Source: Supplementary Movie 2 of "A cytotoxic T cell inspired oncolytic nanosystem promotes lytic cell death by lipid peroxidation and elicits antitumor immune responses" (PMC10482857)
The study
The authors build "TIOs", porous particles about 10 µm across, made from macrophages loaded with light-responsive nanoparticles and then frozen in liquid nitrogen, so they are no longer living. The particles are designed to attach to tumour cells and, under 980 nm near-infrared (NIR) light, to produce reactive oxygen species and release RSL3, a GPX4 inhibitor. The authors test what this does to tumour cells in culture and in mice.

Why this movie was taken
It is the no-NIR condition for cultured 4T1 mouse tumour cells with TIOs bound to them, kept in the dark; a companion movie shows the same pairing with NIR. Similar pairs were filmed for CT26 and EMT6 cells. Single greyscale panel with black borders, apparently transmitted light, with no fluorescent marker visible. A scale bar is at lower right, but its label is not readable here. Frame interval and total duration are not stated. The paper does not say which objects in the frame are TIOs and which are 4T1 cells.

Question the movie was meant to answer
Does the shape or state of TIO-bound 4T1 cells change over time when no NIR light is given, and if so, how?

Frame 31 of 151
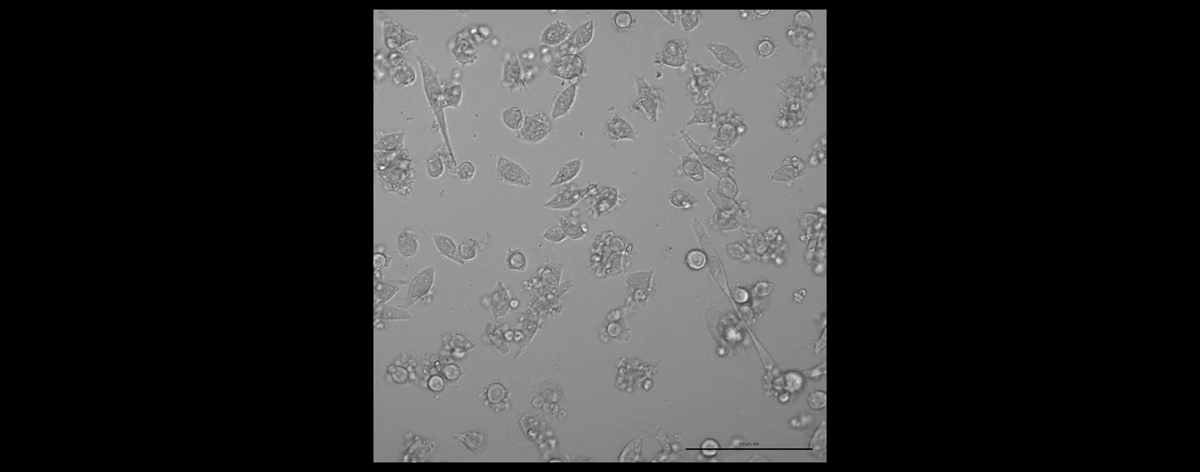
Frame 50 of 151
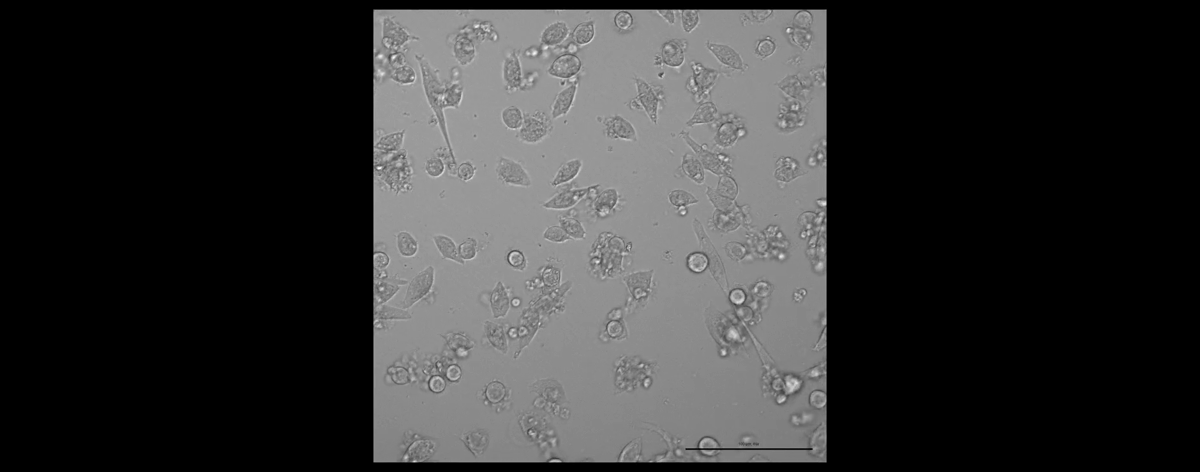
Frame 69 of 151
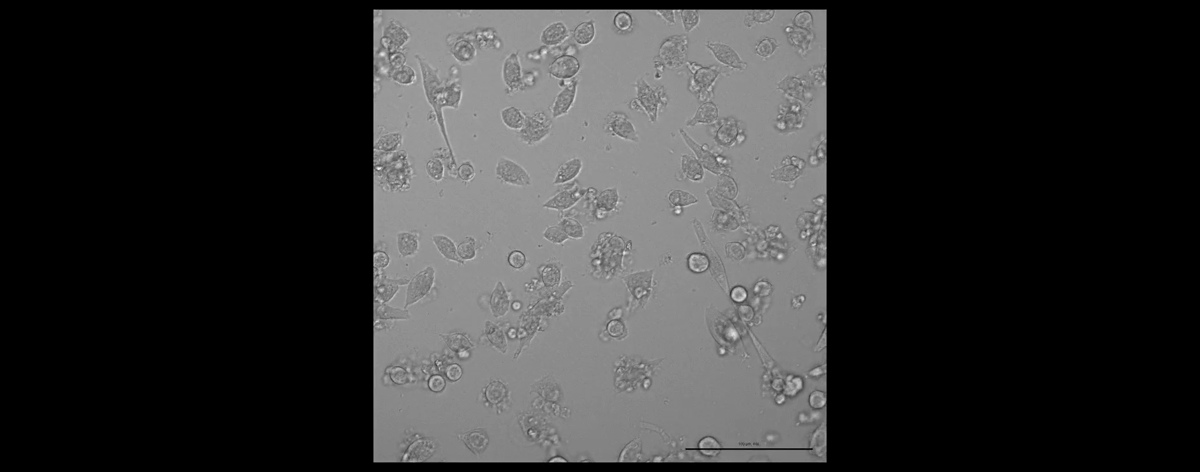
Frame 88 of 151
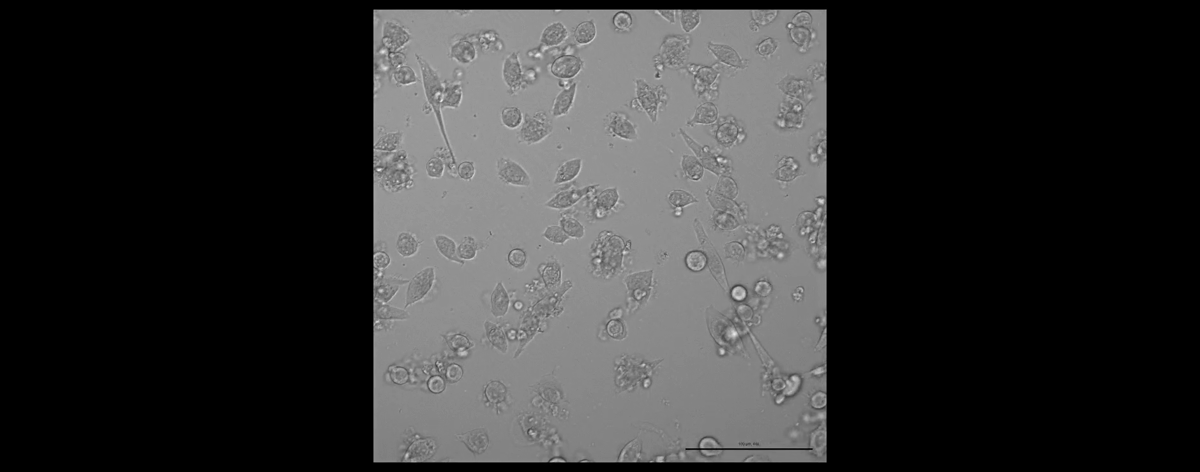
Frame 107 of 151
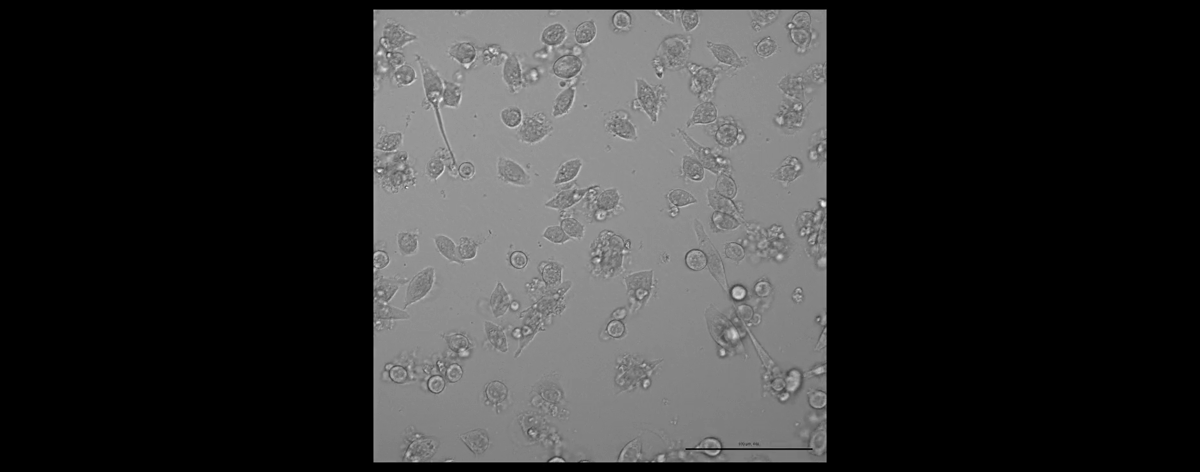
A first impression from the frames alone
A round body collapses into lobes, becomes cup-shaped, then returns to a smooth sphere. Frames: the body is a smooth sphere to about frame 26, deforms at 31, and is a bright irregular cluster by 35. It stays lobed to about 78, forms a crescent or cup around 82-95, a bean around 99-116, and a smooth round body from about 121. Established: apoptotic fragmentation usually proceeds to separate bodies, while ordinary blebs retract individually and quickly. Inference: a long lobed state that resolves through a cup into one sphere could be a cell recovering from near-fragmentation, a failed cytokinesis whose lobes re-fused, or an attempt to wrap the small ringed body beside the cup's concave side (entosis-like or phagocytic). All three would be notable in the dark condition. A frozen particle should not do this unaided, so the body is probably a living cell. Rotation of a dented cell is the main dull alternative.

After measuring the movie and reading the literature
A blebbing cell rounds up again, fate unknown
In the no-light control, one round cell breaks into lobes, stays lobed for about 50 film frames, passes through a bean shape and becomes round again, but it ends dimmer and smaller, and the film cannot tell whether it recovered or died.

The tests that would settle this cell's fate (membrane integrity, caspase, DNA label, depth, later frames) cannot be run on this film. What follows is one body in one movie.

At the lower foot of the long spindle cell on the right of the dark 4T1 culture sits a bright round body about 13 µm across. For about 26 frames it is a smooth sphere. Its edge turns granular (28-29), it breaks into lobes (31-39), shrinks to a very bright angular mass (40-50), carries lobes and a bud until about 78, becomes a crescent (80-98), then a bean, and has a round outline from about 122. It is one continuous body. Field drift is at most 0.3 pixel, with no jump and no focus trend.

It does not return to its starting state. Its hull is roughly a fifth smaller, its excess brightness has fallen by more than half, and the bright area is still horseshoe-shaped around a dark patch. Its internal change roughly doubles while lobed and later falls, but the whole field and two neighbours quieten too, so that fall is no evidence of death.

A peer-review figure labels EMT6 panels 0, 50, 64, 100 and 150 minutes; they show Movie 5 at frames 1, 51, 65, 101 and 151. That gives one minute per frame there. If the equally long Movie 2 shares it, which is inferred, the lobed stage lasts about 50 minutes.

I favour a cell with apoptosis-like or stress blebbing that is dying, at only about 40%. One body in the dark EMT6 movie blebs for about 100 frames and then swells to a pale ghost, and dark viability in the paper is about 80-85%. Against it, this body never balloons abruptly, unlike that cell and two cells under NIR, and it re-rounds gradually. Reversible blebbing in a living cell (25%) and overlap or rotation (16%) remain open. Failed division lacks a clear furrow. The ringed neighbour is never enclosed.

The full sequence appears in 0 of 2 other movies followed through time; three were not tested, and an automatic search failed.

The paper does not describe the event in the passages read and says dark cells kept normal morphology; Supplementary Fig. 4 was read only as a legend. The nearest paper opened, an anastasis review, already reports fragments coalescing after apoptotic blebbing, with markers. Only the setting is left as new.

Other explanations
1. Living cell with reversible blebbing or shape change while rounded, about 25%. For: smooth re-rounding without rupture; two other round bodies stay active most of the film. Against: end state dimmer, smaller and notched.
2. Rotation of a dented body, change of height, or two overlapping bodies, about 16%. For: no z data; a neighbour touches it. Against: complete smooth ring at the start, and new lobes at onset. The crescent-to-round stage could still include rotation.
3. Mitotic cell with failed division and re-fused lobes, about 8%. For: bright sphere at start, rough two-part form at 34-37. Against: no clear furrow, no equal daughters, many lobes; nuclei not visible.
4. Recovery from apoptosis (anastasis), about 5%. For: order of shapes. Against: no death marker, no respreading, incomplete return.
5. Entosis-like or phagocytic wrapping of the ringed body, about 3%. Against: the ringed body stays outside and beside the cup in all frames viewed from 50 to 144.
The remaining few per cent: something else.

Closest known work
PMC6170572 (opened by keyword; anastasis review), the nearest: HeLa cells shrink, bleb and even form apoptotic bodies, then coalesce to near-normal morphology. Same: order of shapes. Differs: death inducer washed out, caspase, cytochrome c and mitochondrial markers used; here none removed, no marker, no respreading. Left as new: only the setting (one TIO-exposed 4T1 cell in the dark), with the cause untested.
PMC4979437 (opened by keyword; blebbishields): apoptotic blebs fuse to reconstruct cells; otherwise secondary necrosis. Same: lobes to one body. Differs: bladder cancer cells, death ligands, biochemical tests.
PMC4876976 (not opened; abstract): blebbishields built from apoptotic bodies.
PMC4632591 (not opened; abstract): blebs expand and retract in many cell types. Differs: single blebs there, a whole-body change here.
PMC12384366 (not opened; abstract): apoptotic contraction, spines and blebbing in single HeLa cells.

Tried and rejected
Body replaced by another: rejected by the continuous track. Drift, focus change, saturation, stage jump: rejected. Wrapping of the ringed neighbour: it stays outside. Complete return to the starting sphere: rejected. Falling activity as a sign of death: withdrawn, because the field as a whole and two neighbours quieten as well. Automatic search for similar bodies in Movies 2, 4 and 6: failed, following background shading, crashing, then dominated by the black border, although it ranked this body first in Movie 2; it is not counted as evidence of absence.

